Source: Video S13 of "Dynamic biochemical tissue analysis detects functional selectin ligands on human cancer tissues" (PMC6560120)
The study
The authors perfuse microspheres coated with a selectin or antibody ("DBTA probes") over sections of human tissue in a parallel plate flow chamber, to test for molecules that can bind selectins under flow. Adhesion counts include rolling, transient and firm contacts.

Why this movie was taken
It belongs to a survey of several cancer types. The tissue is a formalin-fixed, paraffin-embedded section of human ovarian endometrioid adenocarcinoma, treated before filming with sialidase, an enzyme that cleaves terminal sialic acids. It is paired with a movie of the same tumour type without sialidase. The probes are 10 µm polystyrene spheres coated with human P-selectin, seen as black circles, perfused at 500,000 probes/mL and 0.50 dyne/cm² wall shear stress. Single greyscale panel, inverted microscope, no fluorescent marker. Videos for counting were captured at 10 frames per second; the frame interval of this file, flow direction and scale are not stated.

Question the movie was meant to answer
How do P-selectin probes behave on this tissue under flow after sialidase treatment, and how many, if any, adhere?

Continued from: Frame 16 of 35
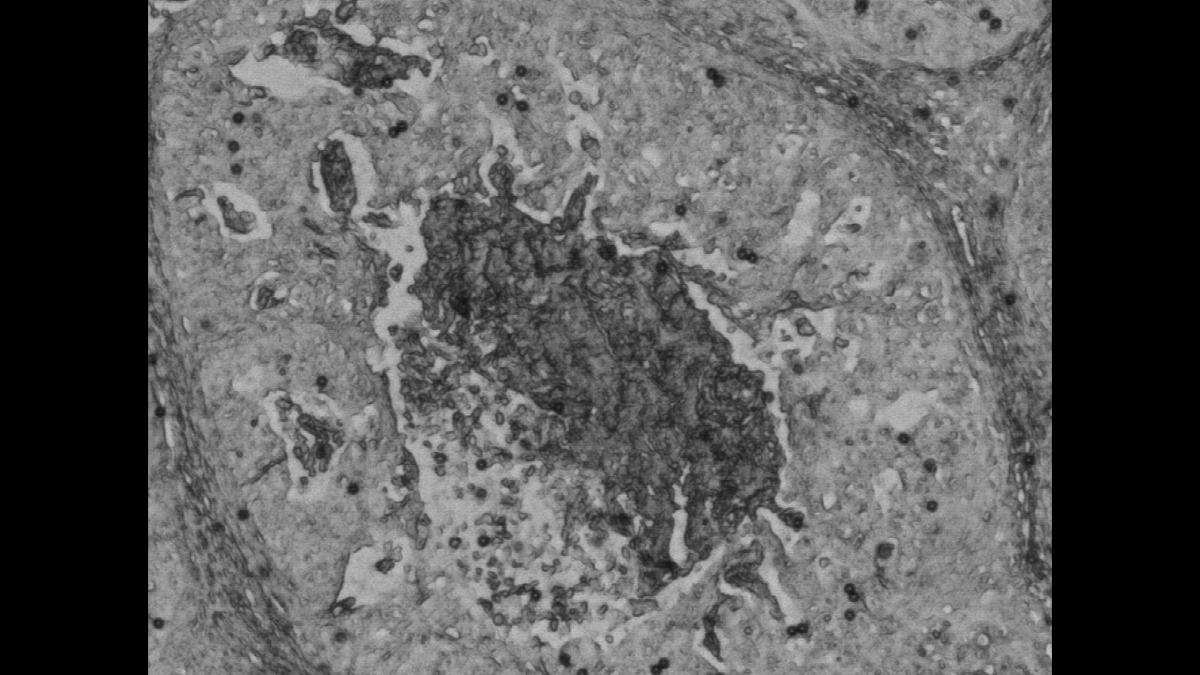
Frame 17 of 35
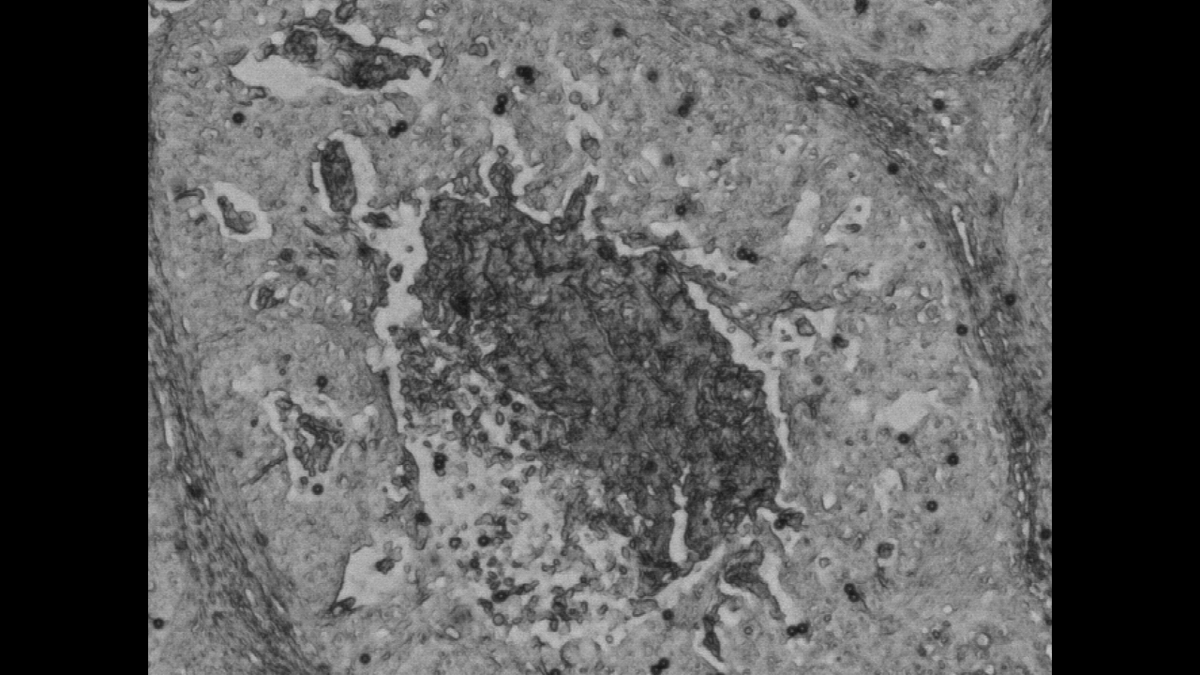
The tissue did not hold the touching pair flagged near the upper stroma. A similar doublet, turned to a different angle, now overlaps the upper held single on epithelium, some seventeen diameters along the same flow line. One like it lay an equal step upstream in frame 15. If these are one object, its two spheres are stuck to each other and tumble along fast, high in the flow, so not every cluster reflects ligand. Another doublet over epithelium lies well off that line and is unlikely to be it.

Within the cavity, a free sphere now overlaps one of the dark cells among the loose fragments, after a step of about four diameters; the held single nearby is untouched. The neighbour gained by the second upper single arrived in steady steps of just over two diameters. None of these contacts counts as capture by tissue until it persists.

The probe released earlier drifts on by about one and a half diameters at the cavity's margin. The other firm contacts endure, including the epithelial pair below the cavity's edge. A sphere that lay just below it is gone, either passing or briefly held.

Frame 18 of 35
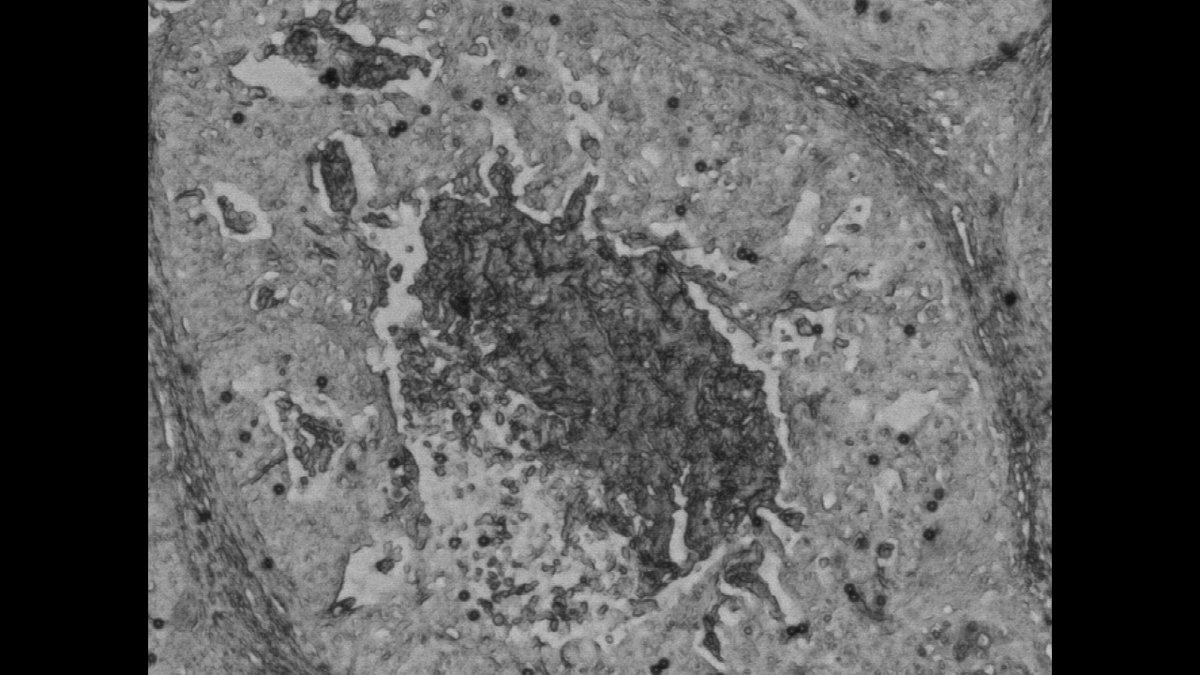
The tissue did not keep the latest newcomers, while its older firm contacts endured. In the loose cavity debris, the sphere that overlapped a dark cell has moved about four diameters to the cavity's edge, at the pace it kept before, so the dead material did not brake it. The held single in the debris remains. Near the upper gland spaces, both held singles have also lost their new neighbours; one of these simply drifted on by about two diameters. Bumping or overlapping probes do not readily recruit more probes or dislodge held ones, perhaps because the held spheres have several bonds or are physically wedged.

Another sphere probably left the lower rim of the debris-filled gland space by about three diameters, again without capture. Two blurred probes over nearby epithelium vanished, as expected for faster spheres above ligand reach. A compact cluster now lies at the uppermost gland space. It sits where one more step of about eighteen diameters would bring the fast doublet, perhaps overlapping a slower sphere; only persistence would suggest adhesion or trapping there.

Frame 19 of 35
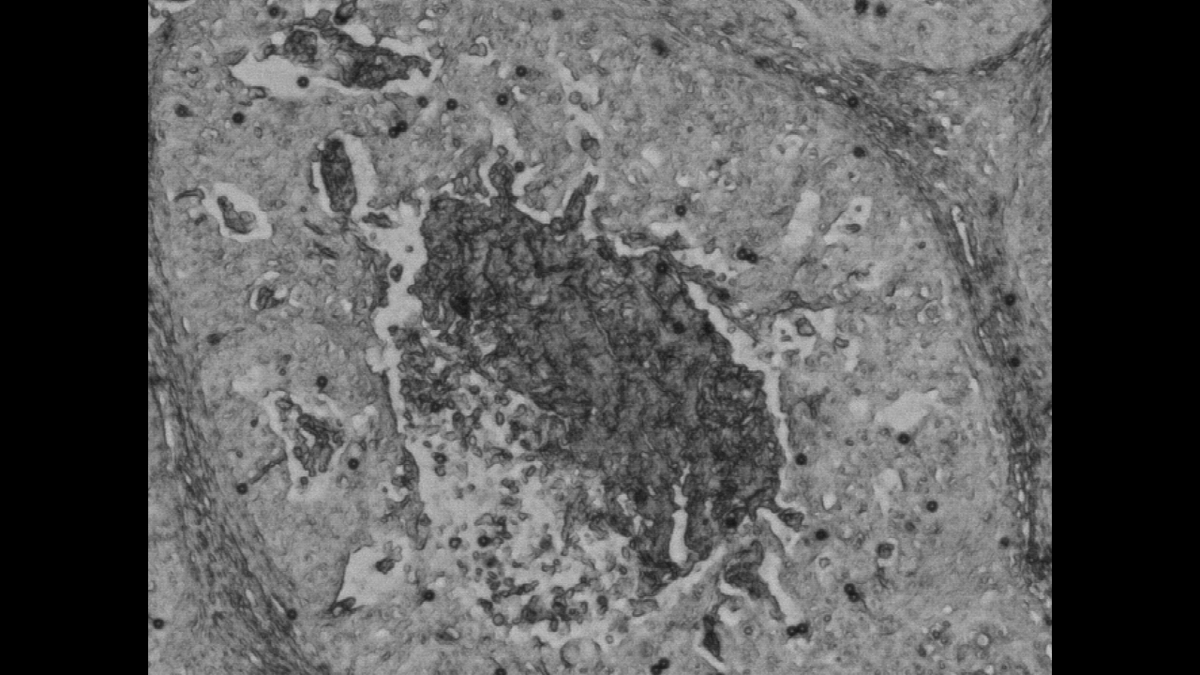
The tissue did not retain the compact cluster at the uppermost gland space. It is gone, with one P-selectin probe now just over two diameters downstream. A fast doublet would by now have left the field, so the cluster was probably that doublet crossing over a slower sphere for one moment, and neither ligand nor the gland's uneven edge had trapped them.

The sphere that crossed the cavity debris moves another four diameters or so, from the cavity's edge onto epithelium. Its repeated long steps favour free travel over bonding. The held single in the debris remains, as do the pair near the elongated gland space and the established pairs and clusters in the lower epithelium. Near that upper pair, one single shifts just over two diameters. Another sphere lies close to where one was seen before, but most of a diameter to the side, so it is probably a different passer-by rather than a held probe.

A companion has appeared about six diameters to the side of the held sphere on the outer stromal band; it must persist before it suggests adhesion. No rolling or firm arrest is established.

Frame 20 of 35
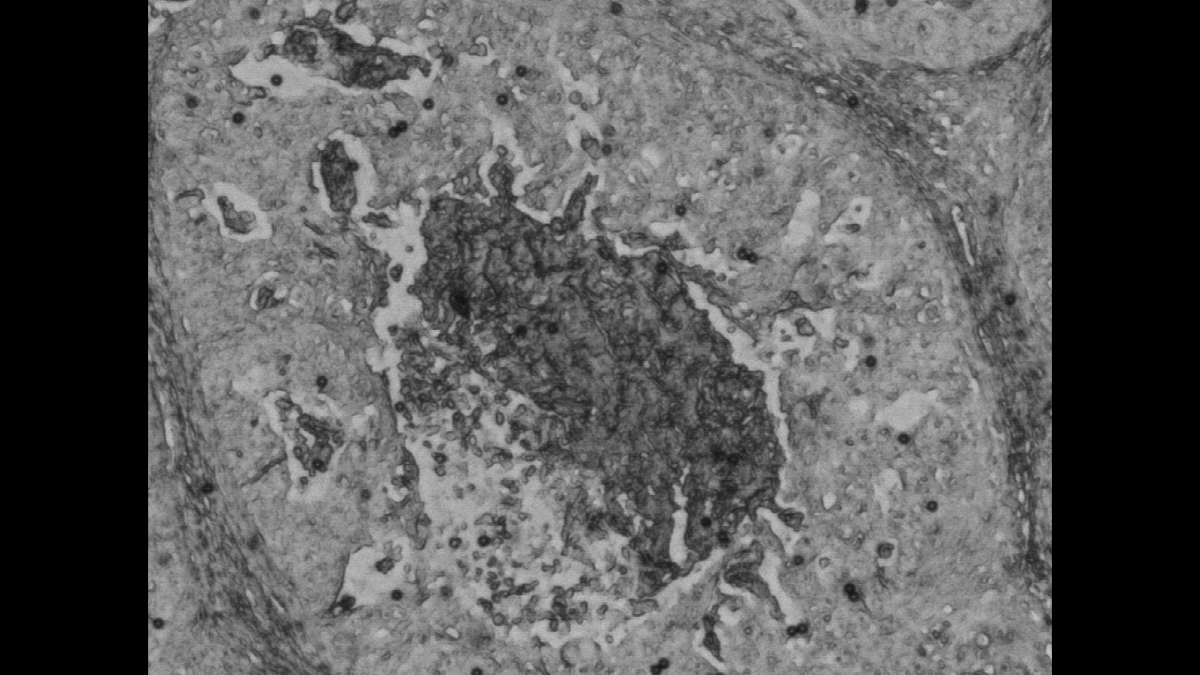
The tissue did not keep the companion that had appeared to the side of the held sphere on the outer stromal band. The companion is gone while the held P-selectin probe stays, so that stroma captured nothing new.

Slow probes keep travelling across several compartments. One moves about two and a half diameters within the uppermost gland space. The sphere followed from the cavity debris covers just over three, from epithelium into the debris-filled gland space beside the cavity, and another passes from epithelium to stroma by about three. Even gland debris has not stopped these probes at first contact, and steady steps still favour drift over rolling.

Two spheres have left the necrotic mass's margin, and a couple now lies deeper over the mass. Their earlier positions suggest that one covers about twelve diameters per frame and the other about seventeen, overtaking it. Both would then be travelling well above ligand reach.

Established singles and pairs on epithelium still hold, so their contacts remain durable at this shear, whether selectin-specific or not. No new firm arrest or release is established.

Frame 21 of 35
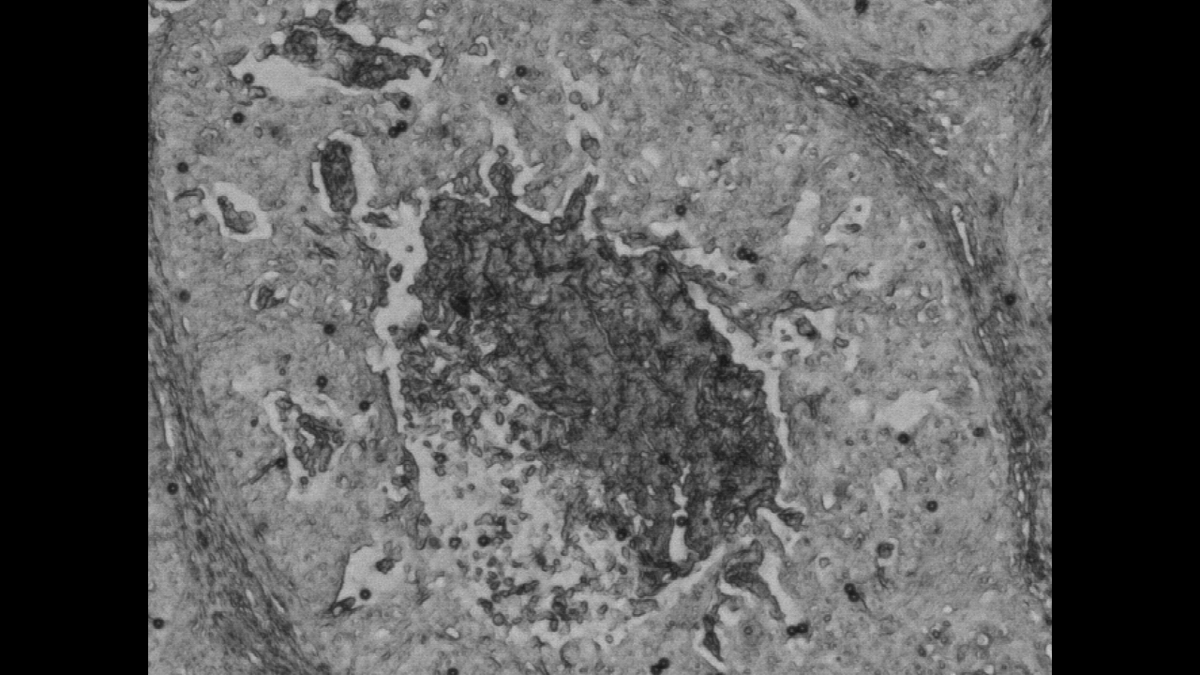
The tissue still fails to stop the slow P-selectin probes, even where they cross irregular surfaces. The sphere that had entered the debris-filled gland space beside the cavity now lies over three diameters farther on, at its downstream edge, so the gland debris did not trap it. Another moves about two and a half diameters within the uppermost gland space. The probe released earlier in the movie is still in view: it steps about two and a half diameters near the bottom of the necrotic mass, onto a narrow cleft. It has not stopped since its release, and now travels slightly faster than it did over epithelium, as if riding a little higher above the surface.

The couple over the mass has separated as their unequal pace predicts. One sphere is at the mass's downstream margin after about twelve diameters, the other over the epithelium beyond the cavity after about eighteen. Both therefore pass high in the flow.

The held single in the cavity debris and the established epithelial pairs and clusters stay put, so their contacts remain durable, though their chemistry is unresolved. No new firm arrest or clear release is established.

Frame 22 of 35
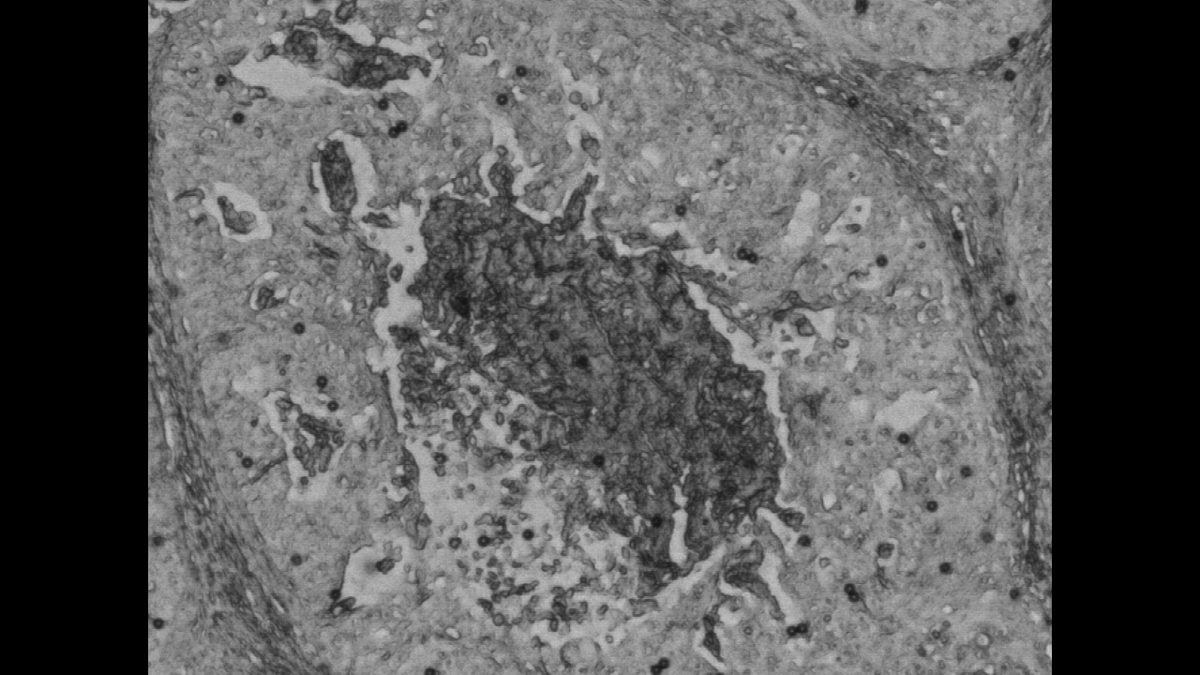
The tissue lets go of the slow P-selectin probes at the very gland borders where they might have lodged. The sphere at the downstream edge of the debris-filled gland space has moved over three diameters onto epithelium. The one crossing the uppermost gland space has also left it, by about two and a half. The probe released earlier has slipped about two and a half diameters out of the narrow cleft in the necrotic mass. Brief residence over recesses or dead cells therefore did not become trapping, and the similar steps still favour near-wall drift over rolling.

Two more spheres, each after a three-diameter step, now lie at gland borders: one enters the debris-filled space and the other reaches the far edge of the clearer space below. They must stay to suggest capture. Beside the debris-filled space, a single stays fixed on epithelium as this traffic passes, and the upper pair and cavity-debris single also hold. Durable retention remains local, its chemistry unresolved.

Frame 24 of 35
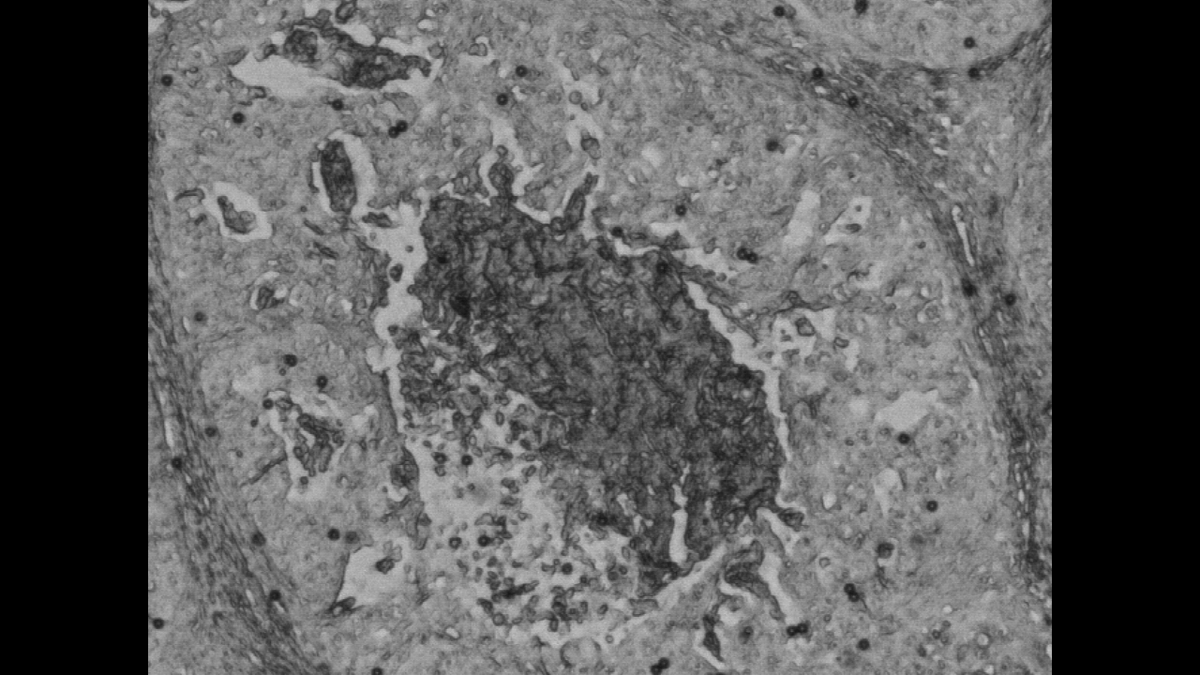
The tissue released both P-selectin probes flagged at gland borders. One crossed the debris-filled space in two steps of about three diameters and now sits at its far rim; the other left the clearer space for the edge of the stroma. The sphere that had already escaped the debris-filled space reached stroma at a similar pace, and the one from the necrotic cleft moved toward loose debris.

These steps need no bonds to explain them: in a watery medium at this shear, a free 10 µm sphere just above the wall should cover roughly two to three diameters per frame, if frames are 0.1 s apart. Another probe crossed the cavity debris onto epithelium in two nearly equal steps of eight to nine diameters, so it was probably higher, supporting the earlier tentative fast matches.

The established epithelial pairs, cavity-debris single and outer stromal single still hold, so firm adhesion remains restricted to sparse sites, its chemistry unresolved.

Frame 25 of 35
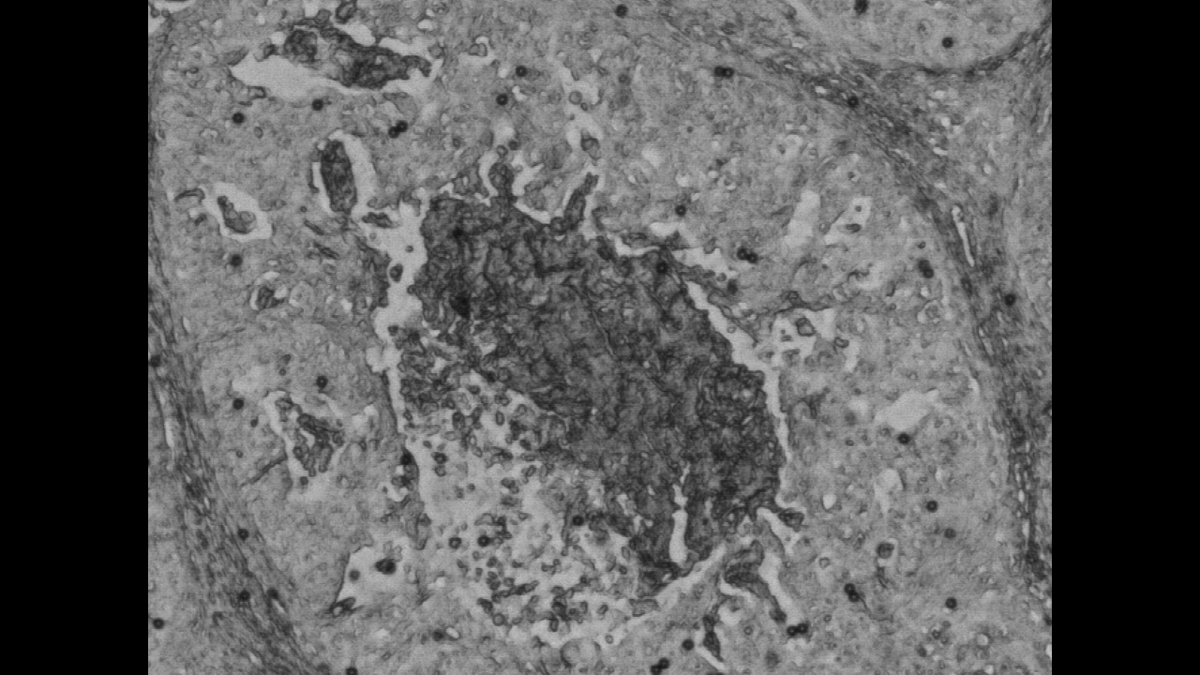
The tissue again failed to keep the P-selectin probes crossing its recesses. The sphere on the far rim of the debris-filled gland space has moved about three diameters onto epithelium. The one that had reached the stromal edge goes about three deeper over stroma, and the one from the necrotic cleft takes another step of just over two. Passing over gland rim, collagen-rich stroma and dead cells leaves their pace almost unchanged, so near-wall drift remains a better explanation than bonds forming and breaking.

The faster sphere that had come out of the cavity probably takes a third step of about nine diameters to the stromal edge, supporting travel higher in the flow.

A probe now overlaps debris in the clear gland space beside the cavity, with another nearby. Neither counts as captured unless it stays. The upper epithelial pair, cavity-debris single and other established contacts hold; no new firm arrest or release is established.

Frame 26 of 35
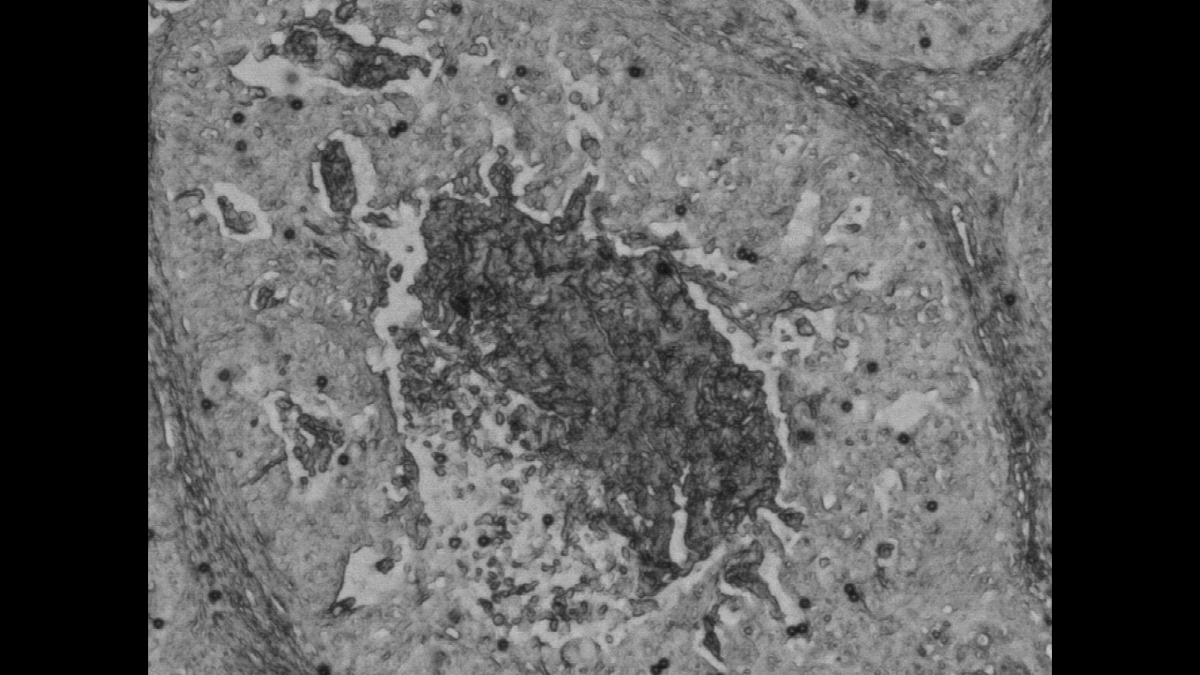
The tissue kept neither P-selectin probe seen in the clear gland space beside the cavity: one has left the open lumen, and the debris that seemed to bear the other is back to its earlier outline. Neither can be traced further, but gland debris did not trap them.

Probes near the surface kept their pace. The sphere that crossed the debris-filled gland space takes another step of about three diameters to the stromal edge, one already over stroma moves about three further, and one in the loose cavity debris does the same. Nothing slows as epithelium gives way to collagen-rich stroma, which again favours near-wall drift over rolling.

Near the upper gland spaces, a sphere moves about two diameters across epithelium while a neighbouring single and the pair hold. Several newcomers, including one near that single and another on the debris-filled gland's rim, must persist to suggest adhesion. Established contacts in the cavity debris, epithelium and stroma endure, so firm holding stays local and its chemistry unresolved.

